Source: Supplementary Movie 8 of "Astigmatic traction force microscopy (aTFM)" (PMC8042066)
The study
The authors combine traction force microscopy with single-frame astigmatic imaging, in which a cylindrical lens makes the shape of a bead's image depend on its height. They use it to measure lateral and vertical forces that living cells exert on a soft gel.

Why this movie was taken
It is the vertical-force map for one rat mast cell (RBL line, expressing Lifeact-citrine) on a 10 kPa silicone gel coated with IgE to activate the cell. It is a computed map, not a fluorescence image; the cell is not drawn. Red 100 nm beads on the gel surface were tracked in 3D, and their displacements relative to the first frame were filtered over 10 time points, interpolated and converted to stress by finite element simulation. Colour shows normal stress (perpendicular to the surface) at the gel top, from -0.15 kPa (dark blue) through 0 (green) to about +0.15 kPa (dark red). Which sign means pushing or pulling is not stated. Single panel; clock printed, 1 s per frame, 1 to 99 s. The description mentions a 5 µm scale bar, but none is visible in the frames supplied.

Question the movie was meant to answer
How is normal stress on the gel distributed beneath the cell, and does it change over time?

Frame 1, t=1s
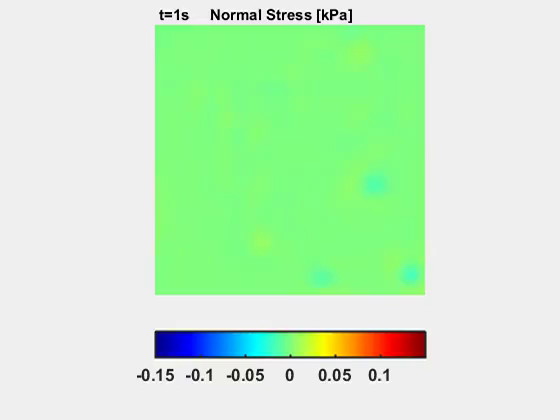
A rat mast cell (RBL) is sitting on a 10 kPa silicone gel, gripping it through IgE fixed to the surface. Mast cells carry FcεRI, the high-affinity IgE receptor. In other work, clustering of this receptor starts Lyn and Syk signalling, and RBL cells on an activating surface spread a lamellipodium before their actin cortex reorganises (PMC6405992). Actin polymerising against the membrane can push into the gel, while myosin-tensioned cortex and actin bundles attached at adhesions can pull it upward as well as sideways. With little outside load, upward and downward forces under a whole cell should nearly cancel, so pushing and pulling zones are expected together. The experiment asks where these vertical forces act and whether they shift over about 100 seconds.

At 1 s the map is almost uniformly near zero, with three very weak negative spots of roughly -0.01 to -0.02 kPa and a few fainter positive ones. This does not mean the cell is relaxed: displacements are measured relative to this frame, so any force already present is subtracted, and the map will report only change. The companion actin recording, apparently of the same cell, places one negative spot under the cell near its margin and the other two on bare gel. The latter are therefore probably bead-tracking or reconstruction error. The sign is undefined, so pushing and pulling cannot yet be told apart.

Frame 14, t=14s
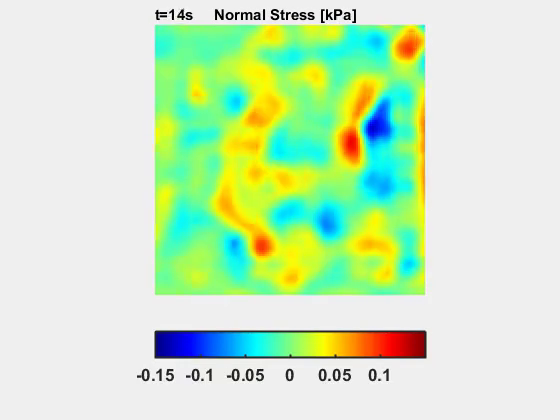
The mast cell is probably changing its vertical load on the gel at several local sites, without lifting or pressing as one unit. The strongest is a pair of opposite stresses side by side, faint by 3 s and reaching roughly +0.11 and -0.13 kPa by 14 s, about 100 pN per µm². Set against the companion actin recording, it lies beneath the cell just inside the margin, next to a cluster of bright actin foci. A curved positive band also develops, along the opposite margin. Growth is slow until about 7 s, then faster, and the main sites strengthen in place, suggesting anchored structures more than a travelling wave.

In other adherent cells, actomyosin pulling obliquely on an adhesion tilts the gel, lifting one side and depressing the other; that could explain the pair. Actin protrusion beside a tensed cortex is an alternative. The spots seen at 1 s that persist and grow lie under or at the edge of the cell, while one on bare gel reached about -0.04 kPa and faded. However, a positive patch of about +0.09 kPa has appeared on bare gel well outside the cell, where no traction is expected. Reconstruction error can thus approach the size of the cell's own signals, and the filter may shape the timing.

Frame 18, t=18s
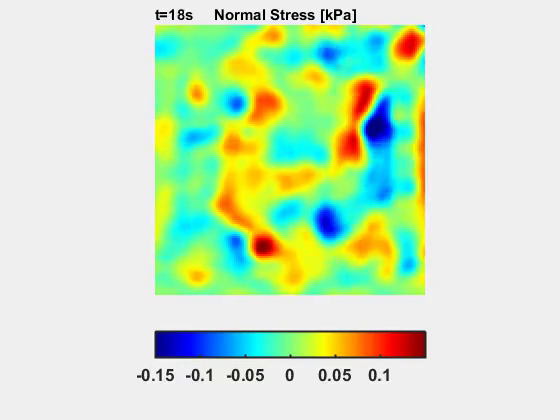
The mast cell keeps changing its vertical load at largely the same sites, but not all at one rate, which suggests local units of cortex or adhesion under partly separate control. In the opposed pair, the negative side deepens to about the scale limit of -0.15 kPa. Of its two positive lobes, one holds near +0.11 kPa while the other climbs from about +0.07 to +0.12, so load spreads along the boundary. Elsewhere, the positive focus ending the curved band rises from about +0.09 to nearly +0.15 kPa, and an isolated negative site deepens from about -0.07 to -0.12. A further negative spot emerges mainly in the last two seconds.

Growth in both signs argues against simple focus drift. Actomyosin tensioning fixed attachments, with actin-rich cortex bearing the counter-load, would fit. However, release of force already present at 1 s could look identical, so "strengthening" in my earlier note should read as growing change, not necessarily growing force.

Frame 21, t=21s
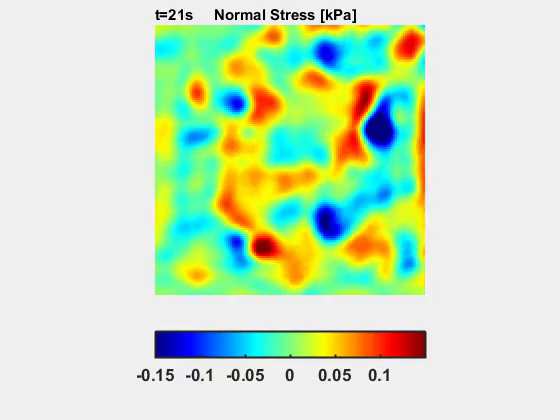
The mast cell now seems to be loading the gel through several opposed pairs, not one. A negative site near the field's edge deepens from about -0.09 to -0.12 kPa while the positive patch just inside it rises from about +0.06 to +0.09, and across the field a second pair grows by a similar step. In these and the original pair, the positive side faces the field's centre and the negative side faces outward. The companion recording puts the negative sides at or a little inside the cell margin, and its lateral displacements point inward around that margin. The mirrored layout would therefore fit actomyosin pulling inward on peripheral adhesions, each pull tilting the gel locally, though the deep isolated negative site breaks the pattern.

Load also shifts at the original pair: its saturated negative core widens, while the lobe that had climbed rises further to about +0.14 kPa and the one that had held eases slightly to about +0.11. The negative tail beneath the core weakens as a bridge forms toward the isolated site, perhaps force transfer between linked cortical regions, or interpolation between sparse beads.

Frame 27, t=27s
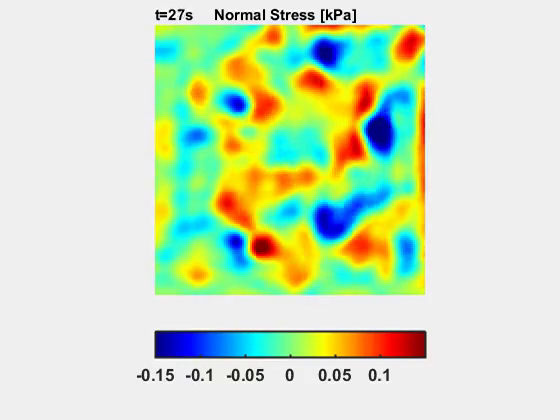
The mast cell is redistributing vertical load between neighbouring sites more than adding it everywhere. At the isolated negative site, the core eases slightly from its near-limit value while the bridge seen at 21 s deepens steadily from about -0.05 to -0.09 kPa, making one elongated zone. Actomyosin tension passing along linked cortex or to neighbouring attachments could do this; the steady progression favours real change over flicker, although interpolation may join separate sites.

The positive patch flanking this zone on its outward side, close to the cell margin, also strengthens, to about +0.10 kPa. Here the positive side faces outward, opposite to the other pairs. Because the companion shear map shows inward-directed stress all around the margin, the tilt of the gel evidently does not follow the direction of lateral pull in any simple way; cortex bearing down inside an adhesion is one possible reason.

At the original pair, one positive lobe eases while the other regains strength to about +0.12, consistent with load being exchanged. The pair near the field's edge keeps growing on both sides. With 10-point filtering, the order of these changes cannot be resolved.

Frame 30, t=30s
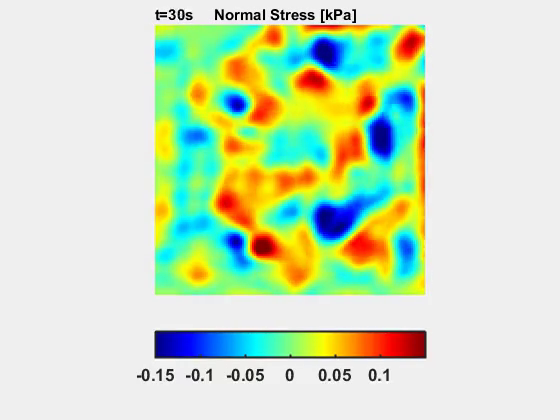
The mast cell appears to be easing vertical load at the original opposed pair while building it at the formerly isolated negative site. At the original pair, the saturated negative core narrows and both positive lobes weaken, the inner one clearly, from about +0.12 to +0.10 kPa. Opposite sides declining together would fit one mechanical unit, as expected if tension on a shared attachment relaxes or the attachment slips. The core's outer arm instead deepens from about -0.07 to -0.10 kPa and becomes a more distinct focus, perhaps a neighbouring attachment taking up load. However, the outer arm's gain and much of the core's retreat arrive together in one second, between 27 and 28 s. Averaging displacements over 10 points should smear a real step, so a bead entering or leaving the interpolation may contribute.

At the other site, the negative core deepens and broadens into the near part of the bridge while the far end changes little, so load is now gathering there rather than spreading along the bridge as it did at 27 s. Its positive flank rises to about +0.11 kPa, again as a pair. Myosin pulling harder on fewer attachments could do this, but no adhesions or actin are shown, and the baseline subtraction leaves absolute force unknown.

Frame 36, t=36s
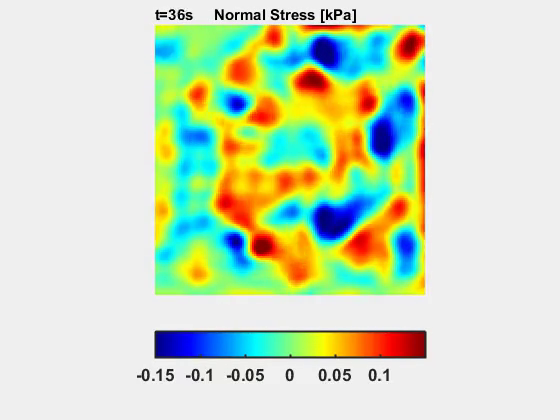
The mast cell is recruiting neighbouring sites into its loaded zones while the main sites mostly stay in place. At the original pair, the outer negative focus deepens from about -0.10 to -0.12 kPa and the area between it and the core fills in, supporting the idea that a nearby attachment is taking up load. The inner positive lobe fades to about +0.08 while the other holds near +0.12, which weakens my 30 s reading of the pair as one mechanical unit.

The outward flank of the formerly isolated negative site gains a second positive focus, rising from about +0.08 to +0.11 kPa, at the cell margin. Myosin tension reaching further peripheral attachments could explain it. The negative patch beyond it also deepens, but the companion actin recording places this patch on bare gel, so it is probably counter-stress or error from the reconstruction rather than an attachment. The site's own core eased and then recovered beyond its 30 s extent, so the load-gathering I inferred then continued after a brief dip.

The pair near the field's edge still strengthens, its positive side now at the scale limit. Sites off the cell and close to the border remain the least certain.

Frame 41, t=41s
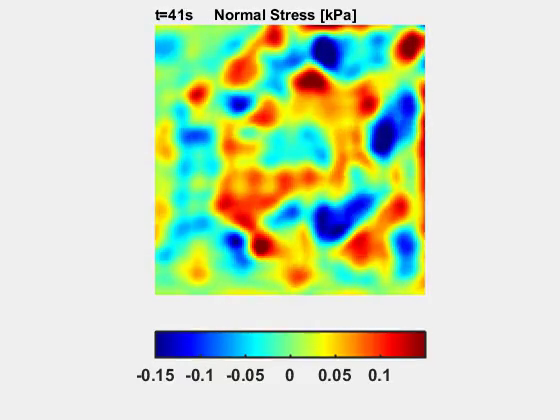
The mast cell is spreading load along existing negative zones while a new negative strip opens between the second pair and the pair near the field's edge. That strip roughly doubles, from about -0.03 to -0.06 kPa, beneath the cell a little inside its margin. At the formerly isolated site, the bridge deepens from about -0.09 to -0.12 kPa midway, and less at its far end, as its core eases slightly, so load is moving outward along it again, reversing the gathering seen at 30 s. The two positive foci on its outward flank hold, forming a band parallel to it. A tensioned actin bundle or strip of cortex sharing load among attachments could give this linear layout, though the 10-point filter smooths any 5-second change and interpolation can join separate sites.

At the original pair, the gap between core and outer focus deepens further, continuing the recruitment seen at 36 s, while its positive lobes change little. The curved positive band also strengthens along part of its length, by roughly 0.02 kPa, as its end focus shrinks slightly. This again suggests local sharing of load, with the main anchoring sites staying put.

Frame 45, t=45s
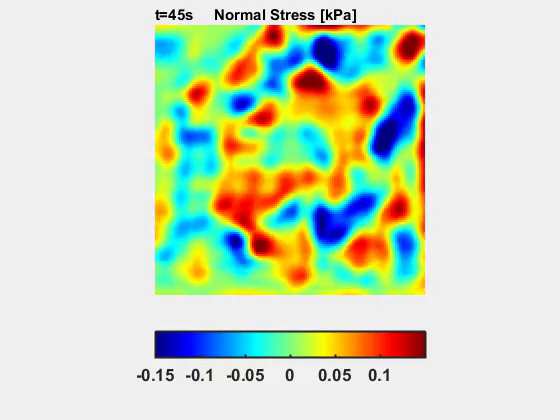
The mast cell continues to share load along the original pair's negative zone, while load at the formerly isolated site becomes less even. At the original pair, the gap between core and outer focus deepens from about -0.09 to -0.12 kPa, mostly by 43 s, so the two now form one elongated zone. Nearby attachments coupled through tensioned cortex would fit, though interpolation could also fuse them.

At the other site, the middle of the core eases from about -0.13 to -0.11 kPa by 43 s and then partly recovers, while the bridge holds or deepens slightly. On the outward flank, the link between the two positive foci thins and the one nearer the bridge rises from about +0.11 to +0.135. Load thus still shifts toward the bridge end, but the parallel positive band I described at 41 s is breaking into separate foci, which favours discrete attachments over one continuous bundle.

The new negative strip between the second pair and the pair near the field's edge deepens further, to about -0.075 kPa, and the second pair's positive side rises from about +0.11 to +0.13. The cell is therefore still adding loaded sites near that margin, while the pair near the field's edge barely changes. The main anchoring sites again stay put.

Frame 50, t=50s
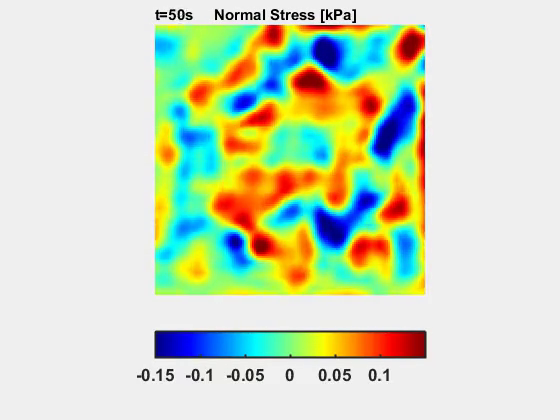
The mast cell is concentrating load back at the core of the formerly isolated negative site, reversing the shift toward its bridge end that I described at 45 s. The core deepens from about -0.12 kPa to near the scale limit, mostly after 47 s, while the bridge narrows and leaves its far end as a separate focus. The positive area on the inward side also sharpens, from about +0.08 to +0.10. Repeated exchange between two fixed places suggests attachments sharing a fluctuating actomyosin load rather than one-way spreading, though a few sparse beads could exaggerate the gap.

At the original pair, core and outer focus stay fused, but the inner positive lobe fades and shrinks while the other holds, so the two lobes still behave as separate attachments. The pair near the field's edge is almost unchanged. The overall pattern has largely settled, with remodelling now local; whether the cell's total force is steady cannot be read from this map.

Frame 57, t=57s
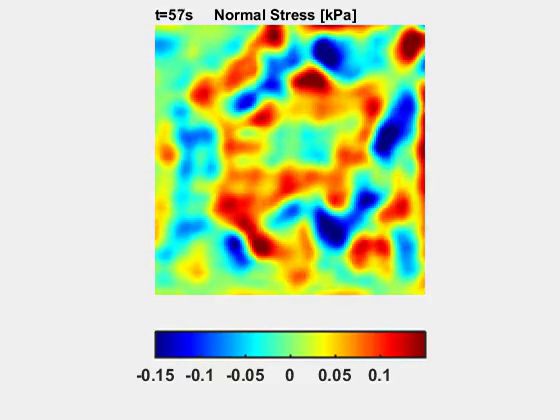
The mast cell is shifting load along its positive curved band while most major sites stay put. The link between the band and its end focus rises from about +0.10 to +0.13 kPa, so the two now merge. The opposing negative core hardly eases, from about -0.14 to -0.13 kPa, and stretches along the cell margin, so this pair is changing shape more than strengthening as one tilted attachment. Actomyosin drawing neighbouring attachments into the load is a plausible cause, though absolute force remains unknown.

At the original pair, the stronger positive lobe eases from about +0.13 to +0.11 kPa and extends toward its neighbour, while a positive patch further inward rises by roughly 0.02. The lobes may therefore be exchanging load locally.

The formerly isolated negative core holds near its limit, so its 50 s gain persists. Its far focus remains joined to it by a continuous negative strip, so "separate" overstated the break. Central negative stress again drifts toward zero.

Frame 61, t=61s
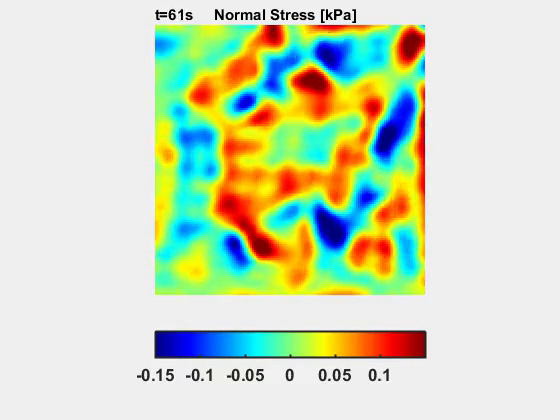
The mast cell is easing its load change along the bridge while keeping it at the formerly isolated negative core. The strip joining them weakens steadily from about -0.10 to -0.07 kPa and the far focus from near -0.13 to -0.11, while the core stays at the scale limit. The positive foci flanking the bridge also fade, by roughly 0.02 kPa. Both signs declining together around one stretch would fit local loss of actomyosin tension or slipping attachments, although return toward the 1 s state is all the map can show. The far focus is becoming distinct again, so the continuous strip I stressed at 57 s was transient.

The pair near the field's edge is no longer steady: its negative core shrinks while its positive side stays saturated and extends inward, with that arm rising from about +0.08 to +0.10 kPa. A neighbouring attachment is perhaps joining the load. The original pair and the curved band's end focus change little, so remodelling remains local.

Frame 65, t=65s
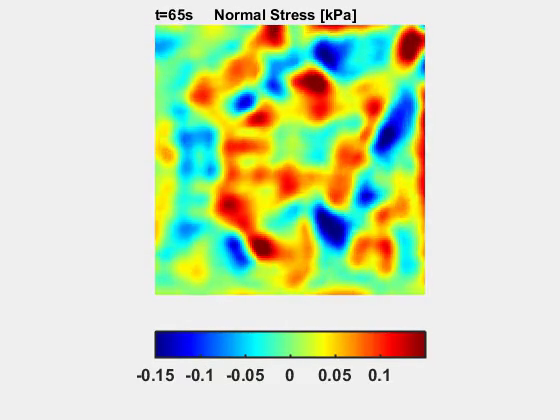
The mast cell is reversing the merger along its positive curved band: the link to the end focus weakens steadily from about +0.13 to +0.10 kPa, while the end focus stays near the limit. The opposing negative core also eases slightly. The coupling I described at 57 s was therefore temporary, as expected if actomyosin tension between neighbouring attachments rises and falls while the attachments stay put.

The bridge beside the formerly isolated site keeps fading, to about -0.05 kPa, and the nearer positive foci on its flank weaken again, yet the core remains saturated and the far focus holds near -0.11. Loss of load between two persistent sites favours discrete attachments over a continuous bundle, although sparse beads limit this reading.

At the original pair, the negative zone eases and its saturated part shrinks, while the positive lobes barely change. The inward arm of the pair near the field's edge rises slightly more, to about +0.11. Much of this change is a return toward the 1 s state, which need not mean the cell is relaxing.

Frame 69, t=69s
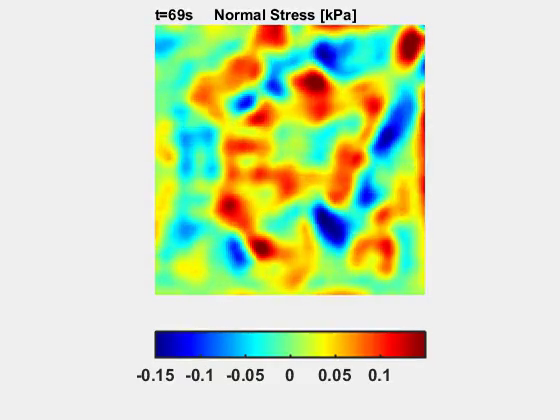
The mast cell is easing its vertical load change slightly at several separate pairs while building it just inward of the original pair. There, the positive patch rises steadily from about +0.09 to nearly +0.11 kPa and joins the positive area below it, while the strip linking it to the stronger lobe thins and the opposing negative zone keeps easing. Actomyosin tension passing to attachments further inward would fit, continuing the rise noted at 57 s.

At the pair near the field's edge, the saturated positive area now shrinks as its negative core weakens, while the inward arm holds near +0.11, so its earlier expansion has paused. The curved band's end focus and its opposing core also ease slightly together. Yet the companion shear map shows lateral stress at both places essentially unchanged, so the cell is probably still pulling inward there and only the vertical part of the load has lessened. The formerly isolated core stays saturated, so any decline there would be hidden, but the easing is clearly not uniform across the map. Most sites remain in place.

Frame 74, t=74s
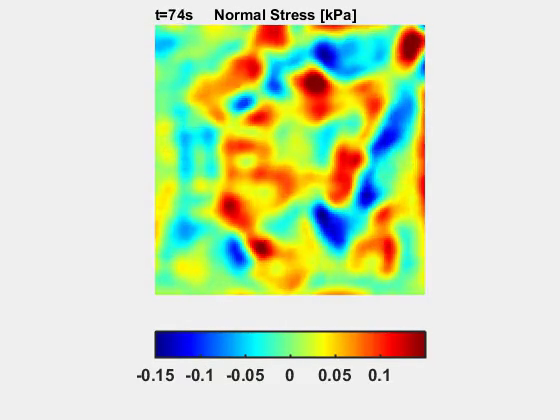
The mast cell is moving load inward and along the boundary from the original pair, where a new opposed pair is taking shape. The original negative core eases steadily from about -0.13 to -0.11 kPa. The positive patch inward of it strengthens along its length, its lower part rising from about +0.09 to +0.11, while the adjacent far focus deepens from about -0.11 to -0.13 and reaches toward the original negative zone. Opposite stresses growing together would fit actomyosin increasing its pull on an attachment between them, perhaps one taking over load from the original site. Sparse beads could still exaggerate the link.

The formerly isolated core, long held at the scale limit, now visibly eases as its saturated area shrinks. At the pair near the field's edge, the saturated positive area expands again, so the decline I noted at 69 s was a short fluctuation. Easing and loading thus coexist, with most sites still fixed in place.

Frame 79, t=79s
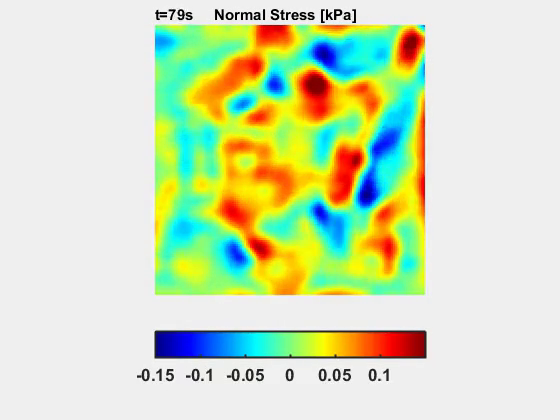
The mast cell is rapidly losing vertical load at the formerly isolated negative site while the new pair beside it strengthens. That site's long-held core falls steadily: its outer part drops from about -0.13 to -0.07 kPa, leaving a smaller focus near -0.12 at the end closest to the far focus. Part of its positive flank fades too, from about +0.08 to +0.05. A detaching attachment would be expected to drop its lateral load as well, but the companion shear map stays near 0.06 kPa there. Cortex ceasing to bear on the gel, or a pull turning more parallel to the surface, fits better; a sudden change would look gradual after the 10-point filter.

Meanwhile the far focus deepens from about -0.13 to near the limit, and the facing positive patch rises to about +0.13 at its upper end. The original negative zone continues to ease, especially its outer arm, and here lateral stress falls too, as it rises slightly at the far focus. This supports the takeover I suggested at 74 s for the original pair, though the timing alone does not show transfer.

The curved band's end focus and opposing core ease slightly, while the pair near the field's edge holds.

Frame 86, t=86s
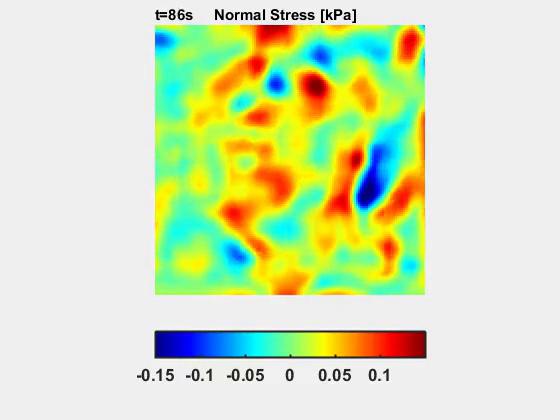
The mast cell has lost the negative load at the formerly isolated site and is concentrating it at the far focus. The last remnant fades from about -0.12 kPa and the area ends positive, near +0.05. Passing zero means this is more than recoil to the 1 s state. Most of the crossing is abrupt, between 83 and 86 s: part of the site goes from about -0.06 to +0.03 in one second. A 10-point average should smear a real step, so a lost or reassigned bead probably contributes, on top of the gradual decline since 74 s. Lateral stress there stays near 0.06 kPa in the companion map, so an attachment letting go is unlikely.

Meanwhile the far focus widens at the scale limit and fuses with the inner part of the original negative zone, whose outer arm keeps easing. The positive patch facing it thins in the middle, but its lower end spreads into the vacated ground, and the outward flank, at the cell margin, strengthens to about +0.11. Positive stress on both sides no longer looks like the simple two-sided pair I described at 74 s; one strong pull or push balanced by surrounding counter-load, perhaps from nearby cortex, fits better.

The curved band's end pair and the pair near the field's edge ease on both sides, while lateral stress under them holds or rises. The cell is thus still pulling inward at its margin with less vertical load there.

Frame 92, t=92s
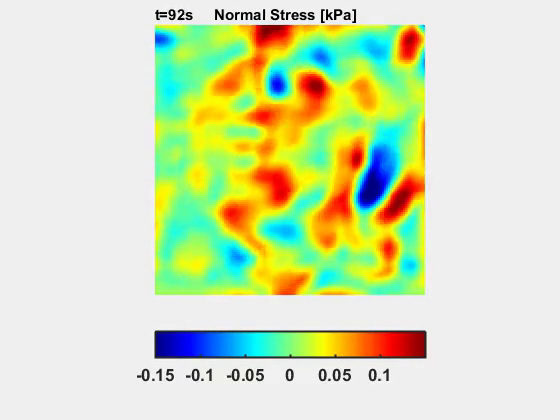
The mast cell is building its vertical load further around the far focus, and both signs grow together. The outward flank climbs fastest, from about +0.11 kPa to the scale limit, mostly by 89 s, while the negative zone broadens at its limit and the thin outer remnant of the original zone retreats. On the inward side, the positive lower end keeps spreading into the area vacated by the formerly isolated site. Opposed growth on both sides supports the single strong pull or push with surrounding counter-load suggested at 86 s. Lateral stress there is already high and changes little in the companion map, so the cell is probably redirecting its load vertically more than adding tension. Reconstructing stress from sparse bead displacements can also exaggerate opposite-sign flanks.

The end pair's negative core and the pair near the field's edge keep easing. However, part of the curved band's inner extension rises from about +0.10 to +0.12 kPa, and the small negative focus beside the edge pair's positive side, which first appeared around 41 s, deepens slightly, so vertical loading also continues elsewhere.

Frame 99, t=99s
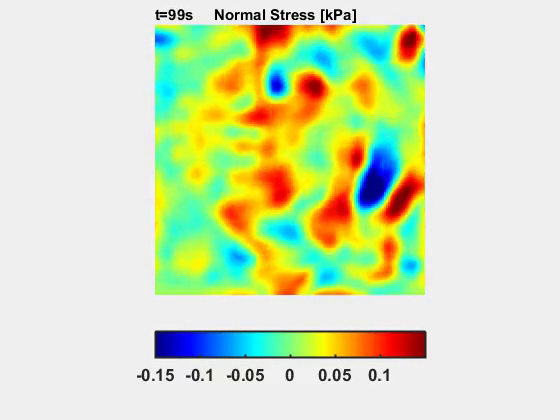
The mast cell is consolidating load change around the far focus in the movie's last seconds, more slowly than before 89 s. The inward positive patch rises from about +0.10 to +0.12 kPa and fills in, while the negative zone widens slightly and its saturated area, like that of the outward flank, extends. Growth on both flanks continues to fit one strong pull or push braced by nearby cortex; the companion displacement map shows a pit in the gel at the negative zone, so negative probably means pressed down relative to its surroundings. Elsewhere, the end pair's negative core shrinks a little as its positive side holds, so decline is not always shared within a pair.

Over about 100 s, vertical stress beneath this cell stays patchy and two-signed, with some sites fixed and others gained or lost. That suggests semi-independent attachments in an active cortex. It is not perfectly balanced: mean stress change under the cell drifts to about +0.03 kPa, against +0.006 on bare gel, as the displacement map shows the gel broadly raised by up to roughly 100 nm. Broad upward pull or focus drift could explain this. The companion shear map grows throughout, so lateral pull increased even where vertical load eased. The map cannot say whether IgE drives any of this.

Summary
Mast cells bind surface IgE through FcεRI, whose clustering, in other work, drives actin assembly and spreading (PMC6405992). Actin protrusion and myosin-tensioned cortex can load the gel vertically at attachments, but neither is shown here. The map reports stress change since the first frame, not absolute force.

From near zero at 1 s, the cell developed neighbouring patches of opposite stress, clear by 14 s and near the ±0.15 kPa limits by about 18–30 s. Until about 74 s most major sites stayed in place while load shifted between neighbours, as expected of semi-independent attachments; a new negative strip also opened from about 41 s. From 74 to 86 s the formerly isolated negative site lost its load and passed zero, while a nearby negative focus strengthened, fused with part of the original zone and became dominant by 99 s, flanked by positive stress. The edge pair's negative side and most of the curved band's end pair had weakened by then. Companion shear maps, apparently of the same cell, keep growing and point inward around the margin, so the fading vertical stress is not general relaxation.

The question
The movie answers it partly. Normal stress change is patchy and two-signed, with strong positive and negative sites beside each other (30, 50 s). It clearly changes with time: the pattern builds from 1 to 30 s, is locally adjusted through 50 s, and is substantially rearranged between 74 and 99 s, when one strong negative site turns positive.

The outline is not drawn, but aligning the companion actin and displacement recordings places the original pair, the isolated site and the final dominant zone under the cell, roughly between margin and centre; the edge and end pairs lie at or just inside the margin. Positive stress coincides with locally raised gel in the displacement map and negative with dips, so positive probably means outward pull, though the convention is not stated. Bare gel outside the cell also carries patches of about ±0.1 kPa, one reaching the positive limit. Small changes and isolated patches therefore need caution. Baseline subtraction, scale saturation and the lack of an unactivated control leave absolute force, peaks and the role of IgE open.

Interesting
First, the formerly isolated site fell from near -0.15 kPa (50 s) to about +0.1 (99 s). The decline was gradual from 74 s, but the sign crossing came largely within about two seconds, abrupt for data averaged over 10 points. Lateral stress there persisted, so attachment release is unlikely. Confidence is high that the mapped sign changed, low to moderate that the cell caused the step. Check that the same beads persist, and image Lifeact-citrine and an adhesion marker together.

Second, the dominant negative zone at 99 s grew as the original pair beside it faded, in lateral as well as normal stress, perhaps taking over its load. The timing fits, but transfer is uncertain. Laser-cutting cortex between the sites, or inhibiting myosin with a non-phototoxic blebbistatin derivative, should alter the exchange if tension links them.

Third, mean stress change under the cell drifts steadily positive, to about +0.03 kPa against +0.006 on bare gel, and the displacement map shows the gel beneath broadly raised, by up to roughly 100 nm. In other spreading cells, the margin pulls up and the centre tends to push down (PMC5056408), so a raised centre would be unusual. Focus drift with fixed map borders is an alternative. Fiducial beads on the underlying glass would distinguish these.

